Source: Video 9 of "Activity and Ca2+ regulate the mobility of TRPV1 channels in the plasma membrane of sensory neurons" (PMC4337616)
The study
The authors use TIRF microscopy to record the position and activity of single TRPV1 channels, capsaicin-activated and calcium-permeable, in the plasma membrane of mouse sensory neurons and cell lines.

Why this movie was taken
It follows one fluorescent spot in a HEK293T/17 cell transiently expressing TRPV1-GFP. The cell is voltage-clamped at -40 mV and filled through the pipette with the calcium dye Fluo-4 and the chelator EGTA; the bath contains 2 mM calcium and is perfused with 100 nM capsaicin. GFP marks the channel; Fluo-4 brightens where calcium rises. Both are excited at 488 nm and appear in the same greyscale image. Left: small cropped region with clock; the red line is the software track of the spot. Right: fluorescence (a.u.) against time, with a blue line for the current time. Recorded at 33 frames per second; printed clock 0.00 to 4.09 s (the caption cites 6.33 s, which does not match this clock). Scale 6.25 pixels per µm, probably camera pixels.

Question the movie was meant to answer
How do the brightness and position of a single labelled spot behave over time, and how do any calcium signals relate to its position?

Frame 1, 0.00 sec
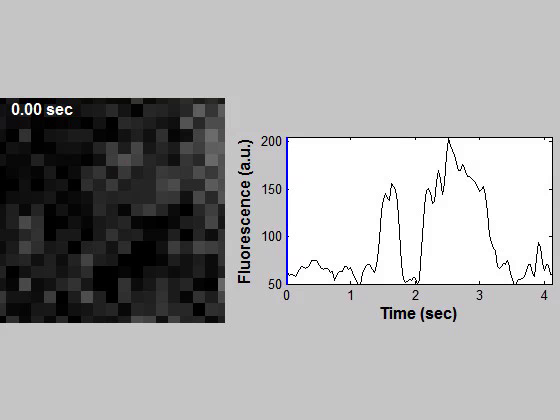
TRPV1 is a four-subunit cation channel that sensory neurons use to detect heat and capsaicin; here a HEK cell makes it with a GFP tag. Capsaicin crosses the membrane and binds within the channel's transmembrane region, favouring pore opening. With the cell clamped at -40 mV and 2 mM calcium outside, an open channel should admit calcium down a steep electrochemical gradient. Fluo-4 near the pore would bind the ions and brighten, while EGTA captures calcium that diffuses away, helping to keep the signal local. TIRF excites only the thin layer of cell next to the coverslip, so one channel's calcium cloud can stand out. The experiment asks when a single labelled site passes calcium, and whether it moves meanwhile.

At the start, this roughly 3 µm patch of membrane shows no strong local calcium signal. Its fluorescence is dim and patchy, and the trace at the time cursor sits near 60 a.u. The site is therefore probably closed, although brief openings could be missed. No discrete GFP spot stands out either, so the frame alone cannot place the channel; GFP and resting Fluo-4 share this signal. The plot already displays later, much larger rises, whose origin and position the coming images must test.

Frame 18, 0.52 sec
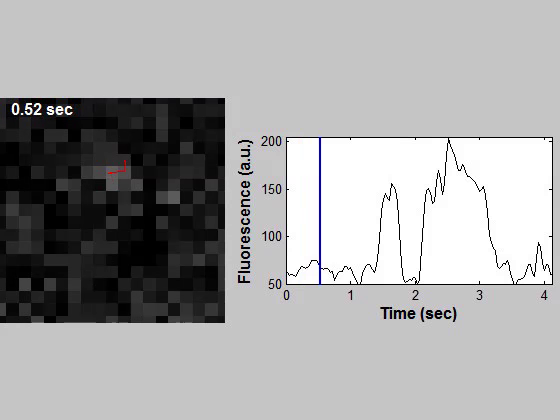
The labelled TRPV1 probably drifts sideways in the membrane while remaining closed, or opening too briefly to register. A faint spot, two to three camera pixels wide and so about the size of a blurred point source, now emerges where the previous note found no discrete GFP. Its signal rises only from about 60 to 75 a.u. and then slips back, within the baseline's own wavering and far below the later peaks. GFP with resting Fluo-4 can account for this, without calcium entry.

The tracked position ends roughly 0.25 µm from its start, mostly through a sideways shift after about 0.3 s. A protein free in the fluid bilayer could diffuse this far in half a second. However, such a dim spot is hard to locate, so some of the apparent path may be fitting error, and a channel in a vesicle beneath the membrane could look similar. Capsaicin can bind without holding the pore open continuously, so this quiet spell does not show that the channel lacks agonist.

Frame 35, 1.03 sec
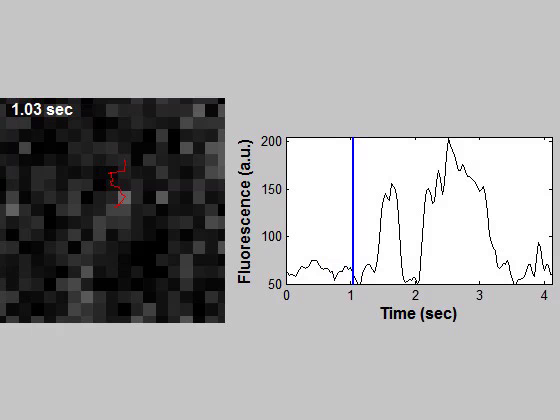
The labelled channel probably keeps wandering through the membrane with its pore shut. The tracked site travels a further 0.45 µm or so, ending about 0.6 µm from its start. Because the faint spot shifts with the track, most clearly between about 0.79 and 0.94 s, the net movement is now harder to dismiss as fitting error, though the small kinks may still be noise. It lingers until about 0.7 s, moves roughly 0.2 µm within a tenth of a second, pauses, then shifts again. Such uneven steps are expected of random diffusion and need no motor or tether. Taken alone, this displacement would correspond to about 0.1 µm² per second, plausible for a membrane protein, but one short path is a weak estimate and a moving vesicle remains possible.

Fluorescence stays near 55–70 a.u., so no sustained calcium entry accompanies the movement. The spot is mobile while apparently silent; whether it still moves when calcium enters remains untested.

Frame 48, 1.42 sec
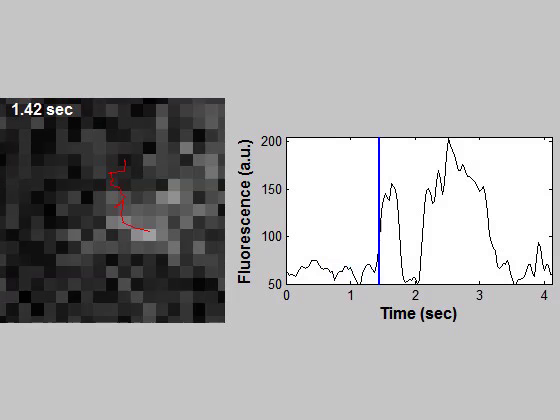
Calcium has probably begun to enter near the tracked site, the first clear sign of an open TRPV1 pore. Until about 1.36 s the faint spot continues its silent drift at 50–70 a.u., pausing between about 1.2 and 1.3 s. Its fluorescence then climbs steeply, and by 1.42 s a cloud over a micrometre wide replaces the compact spot. GFP on a single channel should stay compact, so this spread suggests Fluo-4 binding calcium as it diffuses from a pore, with EGTA limiting its reach.

The source is less certain. The cloud is lopsided, with a second bright area about 0.5 µm from the track's end, and that side was already brightening slightly before the trace rose. A neighbouring channel could therefore contribute. The tracked position also shifts about 0.35 µm toward the cloud after 1.3 s; the channel may be moving as it opens, or the fit may be pulled by the uneven calcium signal.

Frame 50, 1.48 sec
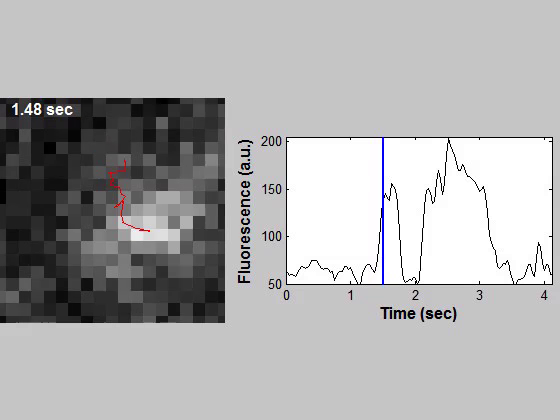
The channel near the tracked site now appears to be holding open, or reopening rapidly, so calcium entry outpaces its removal. Over 60 ms, fluorescence climbs from roughly 80–100 to about 140 a.u. The cloud's bright core grows to about 1 µm across, with a dimmer halo approaching 2 µm. A TRPV1 pore opens far faster than this. Successive images share much of their background noise, as if each were averaged over roughly 0.1 s, so one abrupt opening would also look gradual; repeated brief openings or build-up of calcium-bound Fluo-4 remain possible but are not needed. EGTA binds calcium slowly (PMC6779814), so it would limit this spread without abolishing it.

The brightest area now lies at the track's end and extends about 0.5 µm to one side. The second bright area has merged into this cloud, which makes one main source more likely, though the uneven shape still leaves room for a neighbouring channel. The tracked position shifts by only about 0.1 µm, but Fluo-4 probably dominates the fit, so this may show the calcium source staying put rather than GFP itself.

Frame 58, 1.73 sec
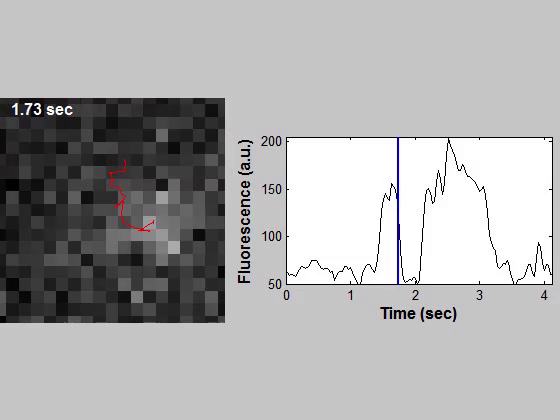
The calcium source near the tracked site stays active for roughly another 0.15–0.2 s, then its calcium signal begins to collapse, probably because the pore is closing. Fluorescence hovers around 140 a.u., peaks near 155 at about 1.64 s, then falls steeply after about 1.70 s; by 1.73 s the cloud has lost about half its contrast, leaving an uneven glow over a micrometre wide. Once entry stops, calcium should leave Fluo-4 within milliseconds, while diffusion and EGTA disperse it, so an abrupt closure smoothed by image averaging would look like this. Brief flickering closures or calcium-dependent desensitization could also lower the influx.

The halo had already contracted by about 1.6 s, while a core about 0.5 µm across stayed bright. This argues against calcium-bound dye simply accumulating and spreading outward; a second source may have shut first, or influx may have eased.

The tracked site doubles back and ends only about 0.1 µm from its position at 1.48 s. That suggests little movement during calcium entry, but free diffusion at the earlier estimated rate would typically give about 0.3 µm, so chance cannot be excluded over so short a time.

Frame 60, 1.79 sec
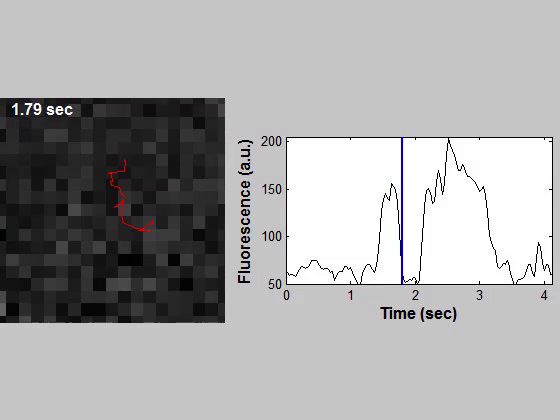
The calcium signal near the tracked site has disappeared, but whether the TRPV1 pore has closed is less certain than the trace suggests, because the image of the whole patch fades as well. The glow left at 1.73 s has nearly gone 30 ms later, and by 1.79 s nothing stands out as the trace falls toward 55 a.u. Over the same few images, the lasting pattern of lighter and darker membrane far from the site, which persisted through the first burst, sinks to about a third of its earlier contrast.

A closed pore would remove the Fluo-4 cloud, but it would not erase the structure of the surrounding membrane. Loss of excitation light or focus, or a cut in the recording, could hide an open channel too. The cloud did start to collapse about 0.04 s before this pattern, so some real decline in calcium entry remains likely.

No discrete GFP spot can be picked out, as expected if the image itself has failed; bleaching need not be invoked. The track shows no clear advance, and with nothing visible to follow, this is not evidence that the channel is immobile.

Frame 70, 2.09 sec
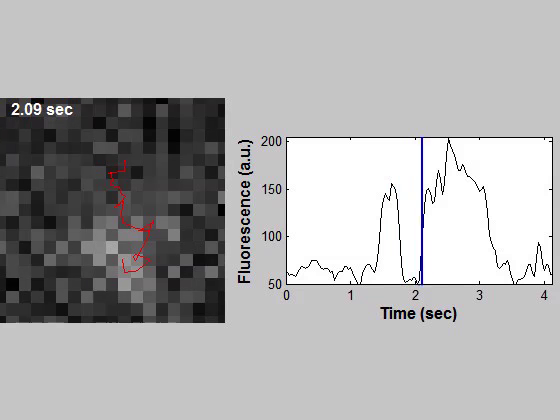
Calcium entry is visible again, most simply because a TRPV1 pore has reopened with capsaicin still present, but most of the preceding dark interval was not a usable record. From about 1.8 to 2.0 s the trace stays near 50–57 a.u. while the patch is an even grey, without GFP spot, membrane pattern or the dark hollow seen beside the site earlier. This silence therefore cannot be read as a 0.25–0.3 s closure. The membrane pattern starts to return at about 2.0 s, roughly 0.07 s before the Fluo-4 cloud, so the source was probably shut, at least briefly, before fluorescence rises to roughly 100 a.u. by 2.09 s. If the same channel is responsible, it has not desensitized lastingly.

The new cloud is over 1 µm wide and centred about 0.5 µm from the first. The track's 0.4 µm jump falls within the blank interval, so the path between the two sites was not observed. Free diffusion at the earlier estimate would typically cover about 0.35 µm in 0.3 s, so the same channel could have moved here, but a different channel opening nearby is equally compatible. The cloud's two bright areas also leave room for more than one source.

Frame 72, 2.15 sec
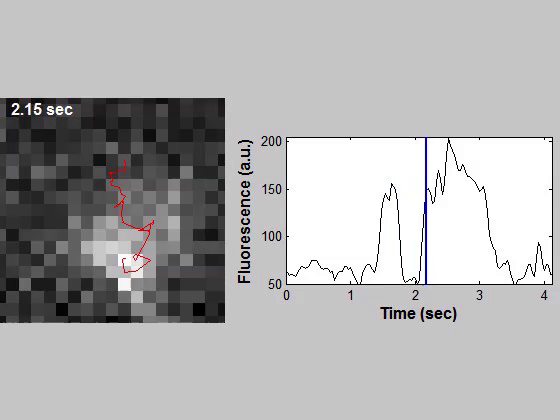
The TRPV1 pore at the tracked site is probably staying open after calcium entry reappeared, because entry keeps outpacing removal. Fluorescence climbs from about 100 to roughly 140 a.u. in 60 ms, close to the level reached in the first burst. A similar level would be expected if one channel reopened, though it does not prove that. The gradual climb is what averaging over roughly 0.1 s would make of an abrupt opening.

The Fluo-4 cloud brightens most beside the track's end, filling the gap between the two bright areas seen at 2.09 s and favouring one main source there. A separate bright strip about 0.7 µm away, visible since 2.09 s, could come from a neighbouring channel or uneven membrane contact with the glass.

The track advances by less than about 0.05 µm, so the calcium source is nearly still, but this interval is too short to show that the channel is anchored.

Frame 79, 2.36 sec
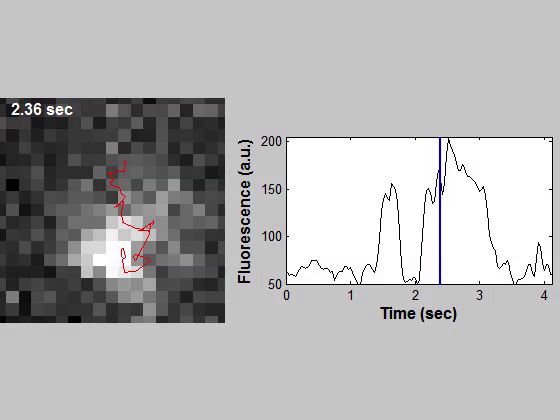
The TRPV1 pore at the tracked site probably keeps conducting, with a brief lapse before calcium entry strengthens. Fluorescence reaches about 150 a.u., slips to roughly 135 near 2.27 s while the Fluo-4 cloud shrinks and dims, then climbs to about 170 as a bright core regrows to nearly 1 µm across. The dip stays far above the 50–57 a.u. baseline, so it fits closures too short for the calcium signal to clear, blurred by averaging; mere noise is also possible.

The new level exceeds the first opening's peak of about 155. More time open could explain this, but so could a second channel close by. The separate bright strip fades as the main core brightens, so it is not driving the rise.

The track loops within about 0.15 µm, against roughly 0.3 µm expected over 0.2 s at the earlier estimated mobility. The calcium source is therefore nearly still, though chance remains possible and the cloud's brightest part lies slightly to one side of the fit.

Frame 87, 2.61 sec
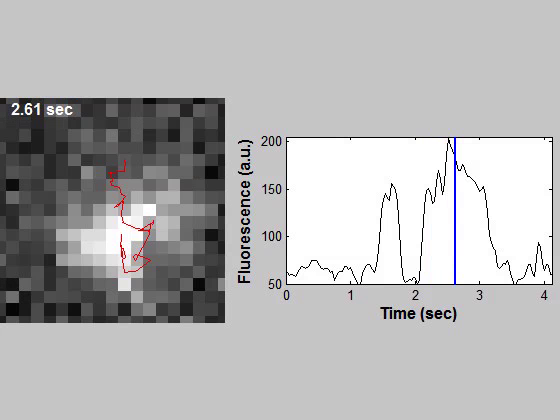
Calcium entry at the tracked site falters again, surges to its highest level so far, then starts to ease, which fits a TRPV1 pore that is open most of the time but interrupted by short closures. Fluorescence drops from about 170 to 145 a.u. near 2.42 s, peaks just above 200 at 2.52 s, and falls to about 180. The Fluo-4 core dims slightly and regrows alongside this dip, making noise a weaker explanation.

Above baseline, the peak is about one and a half times that of the first burst, not a clean doubling. Longer open time could produce it, but so could partial overlap with a second channel. From 2.58 s the core becomes a band over 1 µm long, with one bright end about 0.5 µm from the track, reviving the neighbour possibility; uneven membrane contact could also shape it, and the core is now at the display's ceiling, which hides where its true centre lies.

The tracked position shifts about 0.25 µm, close to the roughly 0.3 µm expected from free diffusion. The calcium source is therefore not still, although the changing cloud may be pulling the fit.

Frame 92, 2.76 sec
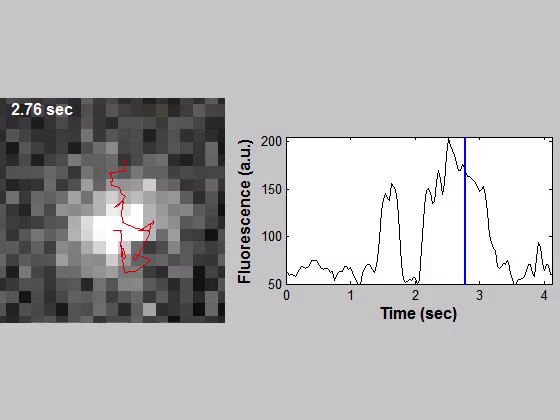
The TRPV1 pore at the tracked site probably stays mostly open, with calcium entry steadier than during the earlier dips and surge. Fluorescence eases from about 180 to 170 a.u., rises briefly to about 176 near 2.73 s, and ends just under 170, still roughly three times the closed baseline. The bump is too small to count as a gating event.

Meanwhile the Fluo-4 signal gathers from an uneven band into a rounder core about 1 µm across, with a dimmer halo. The bright end about 0.5 µm from the track fades by 2.70 s with little loss of signal at the site. This favours one dominant source and weakens the neighbour idea I revived at 2.61 s, although a neighbour that closed could look similar.

The track barely moves until a sideways step of about 0.1 µm at 2.76 s, but the cloud's own centre shifts about 0.2 µm, close to the 0.25 µm that free diffusion at the earlier estimate would typically give. The changing outline contributes to that shift, so this interval shows neither a still source nor a clearly moving one.

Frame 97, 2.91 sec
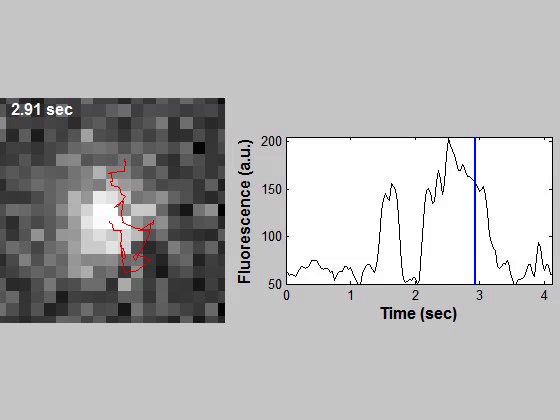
The TRPV1 pore at the tracked site probably still conducts, but calcium entry is easing. Fluorescence slips steadily from just under 170 to about 157 a.u., with none of the earlier dips and rebounds. The brightest centre of the Fluo-4 core shrinks, but the cloud's width at half height hardly changes, from about 1.0 to 0.95 µm, so its calcium is declining in amount rather than drawing inward.

Since the 2.52 s peak, the signal has lost about 30% of its height above baseline, returning to the first burst's level. A second channel closing could explain that return, but the decline has taken about 0.4 s, much longer than averaging between images could produce. Gradually shorter open times in one channel, perhaps from calcium-dependent desensitization, therefore fit somewhat better, though movement of the membrane away from the glass could also dim the signal.

The tracked position shifts about 0.13 µm, against roughly 0.25 µm expected from free diffusion. The source thus moves little, with the uneven core possibly pulling the fit.

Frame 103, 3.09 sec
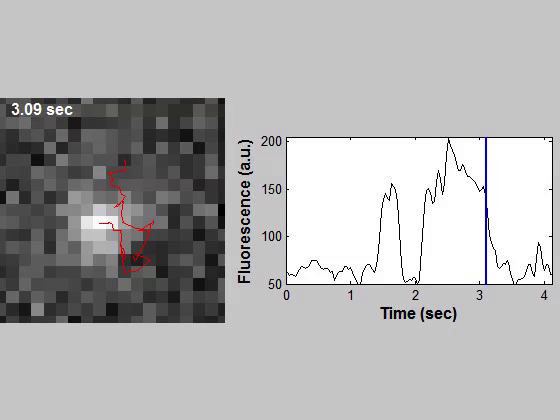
The TRPV1 pore at the tracked site appears to conduct steadily for about another 0.15 s, then calcium entry begins to fail. Fluorescence levels off at 148–153 a.u., with only a minor rise near 3.06 s, and is dropping by 3.09 s. Meanwhile the Fluo-4 halo fades and the cloud's width at half height falls to about 0.75 µm, as expected when influx weakens and calcium disperses. The pore is therefore probably closing, though a brief lapse is still possible.

The plateau weakens the progressive desensitization I favoured at 2.91 s. Similar levels near 150 a.u. in both bursts may mark one mostly open channel, which would make a briefly active neighbour more plausible for the 200 a.u. surge.

The track barely moves until 3.09 s, then steps about 0.13 µm into the shrinking core. This is below the roughly 0.27 µm expected from free diffusion, and the changing cloud may be pulling the fit.

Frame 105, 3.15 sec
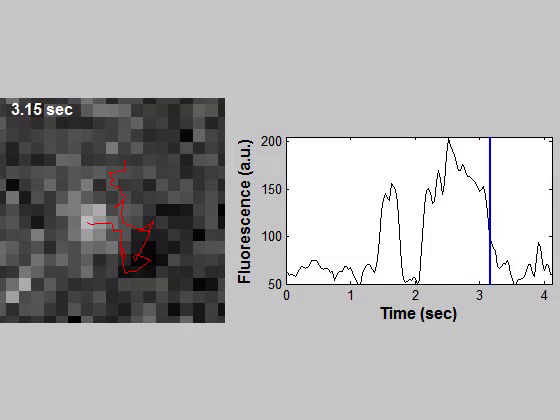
The TRPV1 pore at the tracked site has probably closed, or now opens too rarely to sustain calcium entry. Fluorescence drops from about 140 to about 100 a.u. in 60 ms, losing nearly half its height above baseline, as the Fluo-4 halo fades and the core dims close to where it stood. A fall this fast after a plateau fits gating better than gradual desensitization, and the surrounding membrane pattern stays visible throughout, so loss of the image cannot explain it.

A compact spot about 0.6 µm across remains at the track's end. It is brighter than the pre-opening GFP spot, so leftover calcium or brief openings probably still contribute. A small area also brightens about 1.2 µm away, possibly another channel or noise.

The tracked position moves another 0.16 µm in the same direction as its last step, about what free diffusion predicts (0.15 µm). The channel may be moving again, or the fit may be settling on the core as the halo disappears.

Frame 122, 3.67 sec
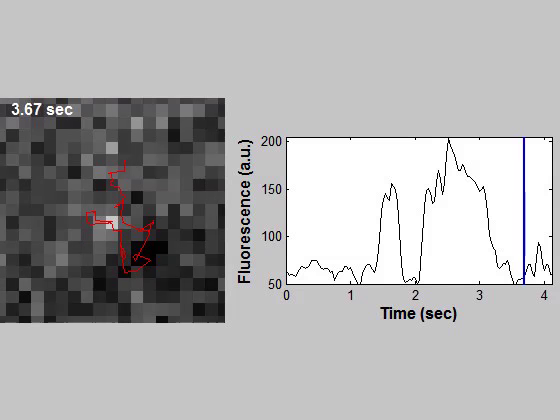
The TRPV1 pore at the tracked site has now closed, and the channel is probably drifting through the membrane again. Fluorescence falls from about 100 to about 67 a.u. by 3.30 s, recovers only to about 75, then drops to 50–57 a.u., at or just below the pre-opening level. Here the membrane pattern around the site, including a dark hollow beside it, stays clear, so the loss of signal is real rather than a failure of the image. The Fluo-4 halo disappears early, while a slower tail lasts about 0.15–0.2 s. Brief reopenings could prolong it, since calcium should leave the dye within milliseconds, though averaging may add to the tail.

A compact spot remains, fading near 3.48 s and then returning; its contrast is close to that of the first silent second, so it is probably GFP near the noise limit. The track makes a small loop and doubles back, and the spot shifts with it by roughly 0.35 µm, against about 0.45 µm expected from free diffusion. Movement without detectable calcium entry has therefore resumed, although so dim a spot is poorly located. The distant brightening at 3.15 s vanished within 0.1 s, so it was probably noise.

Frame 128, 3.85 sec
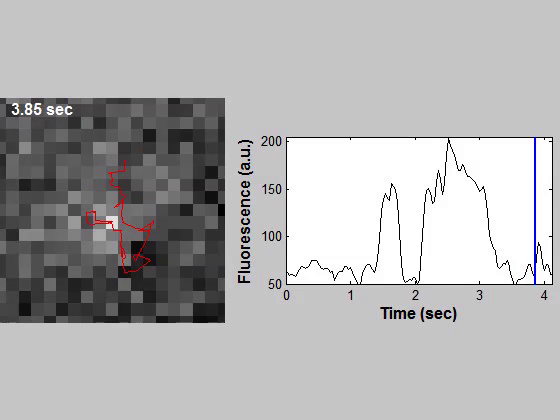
The labelled TRPV1 stays essentially silent for most of this interval, then may be starting to let calcium in again. Fluorescence rises only from about 57 to 70 a.u. near 3.77 s and slips back to about 60. This matches the wavering before the first opening, so it needs no gating event. By 3.85 s, however, the spot brightens and a faint, patchy glow nearly 1 µm across appears around it, mostly to one side, as the trace turns upward. Such spread beyond a compact GFP spot would fit a brief opening detected by Fluo-4, but it is still weak enough to be noise.

The spot keeps its place and the track hardly advances, against about 0.27 µm expected from free diffusion over 0.18 s. The renewed movement I described at 3.67 s has therefore paused while the signal is low, so stillness is not confined to calcium entry. Chance or poor localization could also explain the pause.

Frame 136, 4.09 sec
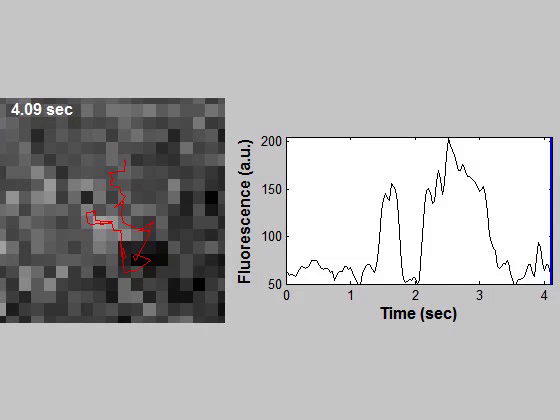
The TRPV1 channel at the tracked site probably reopens briefly, then closes, so the faint glow at 3.85 s now looks more like real calcium entry than noise. A patchy Fluo-4 cloud about 1 µm across is clearest at 3.88 s. Fluorescence peaks near 93 a.u. around 3.92 s, then returns to 60–70 a.u. by about 4 s. This peak is about 40% of the first burst's height above baseline, as expected if a short opening, or several, were diluted by averaging; a weaker neighbouring source is also possible.

The spot holds its place during the rise. As it dims to a faint patch, the track's end shifts roughly 0.1 µm and the remaining brightness about 0.2 µm, against about 0.3 µm expected from free diffusion, so movement may be resuming, or noise may be pulling the fit.

Over the movie, calcium entry comes in three bursts, although the image failed during most of the first gap between them. Typical displacement over 0.15 s is 0.12–0.17 µm in the two main bursts and 0.11–0.14 µm in the silent periods, so this record gives no sign that opening anchors the channel.

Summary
TRPV1 opens when capsaicin binds, and at -40 mV calcium should flow inward. Fluo-4 reports that calcium beside the pore, while EGTA and diffusion help keep the signal local. At first a faint spot, probably GFP on the channel, wanders about 0.6 µm in 1 s without detectable calcium entry. From about 1.36 s a cloud over 1 µm wide forms, peaks near 155 a.u. at 1.64 s and collapses by 1.79 s. From about 1.8 to 2.0 s the image of the whole patch loses its structure, so channel state and position are unknown there. A second burst begins near 2.03 s, about 0.5 µm from the first. It dips and recovers, peaks just above 200 a.u. at 2.52 s, settles near 150 by 3.06 s, and falls from 3.09 s, with a tail until about 3.3 s. A smaller rise peaks near 93 a.u. at about 3.92 s. The site probably switches between closed periods and bursts of opening, though one channel is not proven.

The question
Partly answered. Brightness switches between a baseline of 50–75 a.u. and local calcium bursts (0.00, 1.48, 2.36, 3.09 and 4.09 s). Position changes in both states. From 2.09 to 3.09 s the track moves roughly 0.55 µm, similar to the silent first second, and between 2.36 and 3.09 s the cloud's own centre shifts about 0.4 µm. Over 0.15 s, typical displacement is 0.12–0.17 µm in the main bursts and 0.11–0.14 µm in the silent periods. This movie shows no link between calcium entry and immobility, though Fluo-4 may bias the fit. In other single-molecule work in HEK cells, average TRPV1 mobility fell within 5 min of capsaicin (PMC8395219), but that average over many channels does not say what one opening does.

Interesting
1. The second burst surges to 200 a.u. between plateaus near 150 (2.52 and 3.06 s). A neighbouring channel may have opened briefly, or one channel stayed open longer. Low confidence. Simultaneous single-channel current and GFP bleaching-step counts would help separate these.

2. Between about 1.8 and 2.0 s the membrane pattern, the GFP spot and the calcium cloud are all missing, and the track jumps 0.4 µm. The cloud began to fade about 0.04 s before the pattern and returned about 0.07 s after it, so the source probably did shut and reopen, but it may not be the same channel. Lost light or focus, or a cut in the recording, could explain the blank; the caption's longer duration would fit a cut, but that is a guess. High confidence in the blank, low in its cause. The raw full-field recording would show whether the rest of the cell vanished too.

3. Fluorescence away from the spot rises through the movie, mostly after calcium entry begins, and is nearly three times its starting display level at 4.09 s, although the site's trace is back near baseline. In the authors' Video 10 of this cell, taken before its calcium signals dominate, the cell brightens steadily while the area outside it does not. Calcium from other channels, or more dye entering from the pipette, could explain this. Moderate confidence in a real rise, low in its cause. Raw counts far from the site, repeated without capsaicin or external calcium, would tell.

